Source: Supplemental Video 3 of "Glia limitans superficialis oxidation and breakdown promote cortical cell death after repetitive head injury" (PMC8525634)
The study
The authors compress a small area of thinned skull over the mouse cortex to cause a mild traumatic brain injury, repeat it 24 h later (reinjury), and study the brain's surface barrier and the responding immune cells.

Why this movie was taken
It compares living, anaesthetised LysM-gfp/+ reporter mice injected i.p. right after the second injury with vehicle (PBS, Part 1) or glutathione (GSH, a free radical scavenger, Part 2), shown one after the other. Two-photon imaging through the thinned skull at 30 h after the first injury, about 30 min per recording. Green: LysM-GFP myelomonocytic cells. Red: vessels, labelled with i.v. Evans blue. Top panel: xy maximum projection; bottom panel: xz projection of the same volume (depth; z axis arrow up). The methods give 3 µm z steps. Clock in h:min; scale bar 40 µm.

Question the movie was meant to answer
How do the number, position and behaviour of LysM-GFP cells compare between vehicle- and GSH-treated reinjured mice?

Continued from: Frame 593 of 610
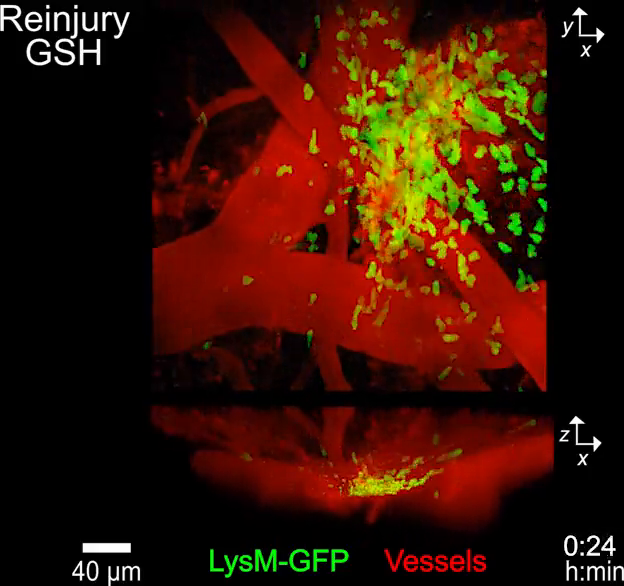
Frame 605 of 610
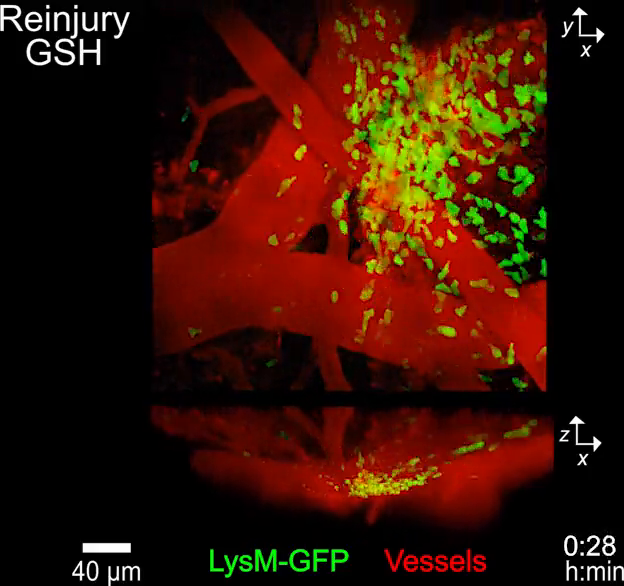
The myeloid cells stay concentrated at the core but pack less tightly by 0:28, when many appear compact and separate. Beside the core, strings of cells present at 0:26 break into new groups within 2 min, while an arc of cells roughly keeps its place, so some are probably held by a local cue as neighbours crawl past. Cells over the large vessel spread into irregular shapes at 0:26, and few such shapes remain at 0:28, consistent with protrusion and retraction.

On the opposite flank, one or two GFP cells near the thin branch change position, one reaching the edge of the Evans blue specks, but none cluster. Whatever the specks are, they do not suffice to start a swarm here.

Overall, this GSH-treated mouse still recruits and swarms, in a smaller part of its field than the vehicle mouse. Its core loosens over the last 6–8 min, much as the main vehicle swarm did, so the two differ more clearly in cell coverage than in how long packing lasts; whether GSH caused that needs more animals.

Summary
LysM-GFP cells, probably mainly neutrophils and monocytes, gather at the brain's injured surface. Neutrophils swarm into the meninges after a single compression injury [PMC11131220], and in other tissues they crawl toward dying cells and relay the call to each other, but no trigger or attractant is visible here.

In the vehicle mouse, hundreds of cells already crowd the tissue and vessel margins at 0:00. Gap cells become irregular and start packing by about 0:04–0:06, swarm tightly to 0:14–0:16 and separate by about 0:18–0:22. The branch angle is dense by 0:12, stays so, and packs tightest at 0:26, as GFP cells line that branch from about 0:18.

In the GSH mouse, cells start mainly in one patch with small outlying groups. They pack into a core by 0:06–0:08, then chains and separate cells fill the adjoining tissue by about 0:18. From 0:22 the core loosens but stays occupied at 0:28. Outward spread and new arrivals could both contribute. Evans blue haze jumps by 0:02, peaks by about 0:08 and fades, so it is weak evidence of leak; a core spot and a few specks persist.

Each recording replays, so repeats are not new events.

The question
Partly answered. Number: GFP covers about 44–50% of the vehicle field and 13–19% of the GSH field (frames 37, 217, 341, 503), so the gap narrows slightly but never closes. In the paper's other recordings, measured the same way, control-antibody reinjury covers about 54–61% and a single injury about 7–18%, so this GSH field resembles a single injury. Position: vehicle cells spread across most of the field, GSH cells around one patch. Most appear superficial in both, though the boundary between meninges and cortex is unlabelled. The depth view is drawn in perspective, so its bowl and slopes are not tissue contours. Behaviour: cells move, swarm and loosen in both, the main vehicle swarm mostly by 0:22 and the GSH core over 0:20–0:28 (79–127, 413, 605), so GSH did not abolish swarming and no clear difference in swarm lifetime is shown. These frames fit reduced recruitment with GSH, but coverage is not a cell count and cells were not tracked. One mouse and field per treatment, with different vessels and possibly different injury placement, cannot establish a drug effect.

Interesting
First, one vehicle aggregate disperses while its neighbour about 100 µm away, in a branch angle, persists and tightens. Separate cell deaths, self-limiting relay signals or adhesion near the vessel could explain this. I am confident of the contrast, but unsure why. Imaging a death dye with LysM-GFP, with and without LTB4-receptor blockade, would test it.

Second, cell-sized Evans blue specks appear beside a thin branch in the GSH mouse without GFP clustering, and persist as the haze fades (503, 605). Dye leak and damage may extend beyond the swarm, or phagocytes may have taken up dye. Confidence is low to moderate, since optical clarity also changes. A second, large tracer, a death dye and labelled macrophages would separate these.

Third, several deep vehicle cells shift toward the surface while the vessels hold still, one while also moving outward. Traffic from penetrating vessels or cortex toward the meninges is possible; perspective leaves distance, and for some cells direction, uncertain, and route is unknown. Sparse labelling, faster imaging with true depth coordinates and vessel-wall and glia limitans markers would show whether cells crawl inside, along or outside vessels.

